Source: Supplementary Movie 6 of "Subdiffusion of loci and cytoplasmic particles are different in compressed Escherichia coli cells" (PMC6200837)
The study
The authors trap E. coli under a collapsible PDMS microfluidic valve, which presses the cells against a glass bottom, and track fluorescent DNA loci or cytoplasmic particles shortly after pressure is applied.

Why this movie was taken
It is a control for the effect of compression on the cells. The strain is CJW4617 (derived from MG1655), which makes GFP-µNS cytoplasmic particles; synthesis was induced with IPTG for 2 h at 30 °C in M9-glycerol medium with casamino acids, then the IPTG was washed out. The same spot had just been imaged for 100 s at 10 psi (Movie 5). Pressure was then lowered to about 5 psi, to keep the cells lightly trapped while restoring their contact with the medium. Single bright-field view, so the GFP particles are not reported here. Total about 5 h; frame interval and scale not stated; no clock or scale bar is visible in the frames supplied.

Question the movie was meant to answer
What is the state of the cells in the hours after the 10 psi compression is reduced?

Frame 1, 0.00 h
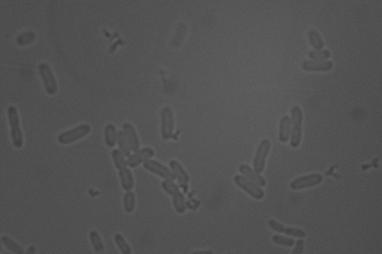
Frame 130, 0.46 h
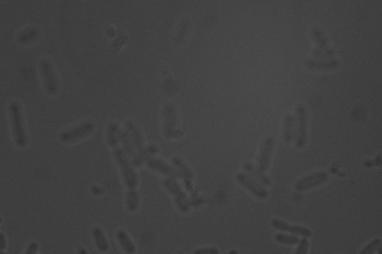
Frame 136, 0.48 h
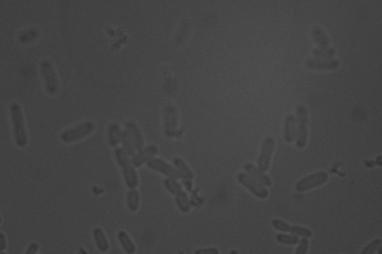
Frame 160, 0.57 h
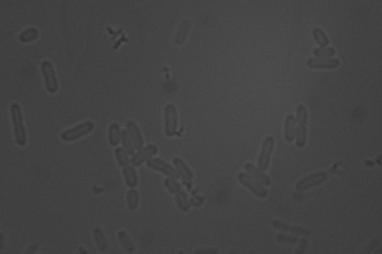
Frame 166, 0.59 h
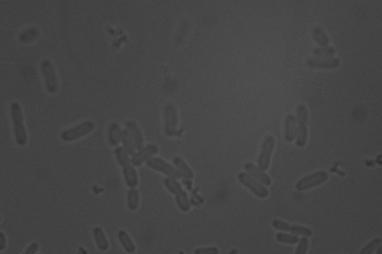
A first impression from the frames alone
Several growing rods advance mostly at one pole while the other stays nearly fixed. Measured against the top debris, the cluster-facing pole of the slanting rod hardly moves in five hours, while its far pole accounts for nearly all the lengthening. The upright rod likewise keeps its upper pole in place and extends downward, and the long right-hand rod extends mostly downward. The left-edge rod lengthens at both ends, so image drift alone does not explain this. In other work E. coli inserts wall along the flanks and not at one pole, so the likely cause is uneven grip: one pole stuck to glass or PDMS, or a gap that widens in one direction so the free end slides toward lower pressure. The advancing ends point away from the upper middle of the field, which fits a gap gradient but rests on very few cells. The notes treat growth only as total length.

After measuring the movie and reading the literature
Some squeezed bacteria lengthen from one fixed end
Under a half-closed rubber valve, 2 of 6 measured growing E. coli kept one end almost still for five hours while the other end travelled, most likely because the cells were held unevenly, though what held them could not be tested.

Do growing E. coli under a half-closed valve advance at one end, and if so why? The tests that would settle the cause (adhesion, gap height, pole age, wall labelling) cannot be run on this movie, so only the motion itself is shown.

The motion is real but not general. After drift removal with three agreeing debris pieces, 2 of 6 measurable growing rods keep one pole nearly still throughout. The slanting rod doubles in length with its cluster-facing pole moving 0.8 px and its far pole 30.8 px; the upright rod moves 1.2 and 11.3 px along its axis. A third, the long right-hand rod, holds its upper pole only from frame 150 to 910, then slides downward as a whole. The other three lengthen at both ends, including the left-edge rod (5.2 and 9.1 px). The upright and right-hand rods also shifted bodily by 2-3 px in the first half hour. Two non-growing cells show a noise floor of about 1 to 3.5 px.

The first reader suggested uneven grip rather than polar growth. The division site gives a partial test. In 3 of 3 rods with a stable septum both halves lengthen, and two of these are one-sided movers: the right-hand rod (8.4 and 7.5 px) and, after frame 1090, the slanting rod (5.3 and 4.1 px). This speaks against growth at one tip, but it does not cover the slanting rod earlier or the upright rod at all.

What does the holding is inferred. Polar adhesion is a published behaviour: isolated E. coli between glass and agarose shift their centre of mass while elongating because one pole, usually the old one, adheres more strongly (PMC5856753). On that paper's 0-0.5 scale the slanting and upright rods score 0.48 and 0.40. The right-hand rod scores 0.86, which a fixed pole alone cannot produce; it slides or is pushed, and it touches a neighbour.

A widening gap could add such sliding, and valves of this type close unevenly (PMC4873973). The evidence here is weak: nine of nine advancing ends fit one outward centre, but chance gives this about 8% of the time, the directions were entered by hand, and cell widths show no gradient.

The companion movies gave no clean repeat. The source paper only says the cells regrow. I take this as an ordinary effect, asymmetric anchoring, in a new setting. It is a useful caution when reading growth direction in trapped cells, and little more.

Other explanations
1. Gap gradient or squeeze-out toward lower pressure (about 25% as main cause; may add to pinning). For: all 9 of 9 advancing ends can be described as pointing away from one centre; two cells slide bodily (right-pair rod, small top-left cell); PMC4873973 says valve closing is non-uniform and edge cells are squeezed less. Against: needed tests are gap height and valve geometry, neither available. With a freely chosen centre 43 of 512 sign patterns fit perfectly (p about 0.08, assuming independent cells) and the centre is unconstrained; the 9 directions were entered by hand, two cells (lower-middle and upper-right) having no complete pole fit and several having weak asymmetry; apparent starting widths (13.9-16.0 px) show no centre-to-edge trend.
2. Pushing or blocking by neighbours (about 10%). Plausible for the right pair, whose short neighbour also moves down (by eye). Unlikely for the isolated upright rod.
3. One-pole growth (about 3%). Against: both halves lengthen in 3 of 3 resolvable rods; PMC4471898 reports insertion around the whole periphery in compressed E. coli, poles included.
4. Drift, focus or tracking artefact (about 2%): debris agree; A is stable for three start windows in the slanting (0.47-0.50) and upright (0.37-0.40) rods.

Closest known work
Nearest: PMC5856753 (Duvernoy 2018, passages opened). Isolated E. coli between glass and agarose shift their centre of mass as they elongate; A_cell runs from 0 (uniform adhesion) to 0.5 (polar adhesion), is reduced in adhesion mutants, and adhesion is stronger at the old pole. Same: one end held during elongation, same index (0.48 and 0.40 here). Left as new: only the setting (PDMS valve after 10 psi), and one rod with A above 0.5, which may be sliding or pushing. Pole age is unknown here.
PMC4471898 (passages opened): growth under compression with insertion around the whole periphery; no one-sided pole motion in the passages seen.
PMC4873973 (passages opened): same kind of valve, non-uniform closing; no growth direction in the passages seen.
PMC2818839 and PMC6923479: search abstracts only, not opened.

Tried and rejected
Automatic mask tracking failed late for the upright, left-edge, debris-side and lower rods; a hand-guided axis-profile fit replaced it for the rods with full tracks. An unconstrained septum search was unstable; a waist-based search replaced it, and the slanting rod before f1090 and the debris-side rod stayed unstable and are not used. Starting at f150 for three rods avoided an early 2-3 px shift; rerun from f1, f150 and f300 it changes no conclusion but raises the right-pair A. Width as a proxy for gap gave no trend; the outward-direction test did not reach significance. Middle windows of movie 4 were unstable. One far-right debris template failed and two camera dust spots were not used for drift.

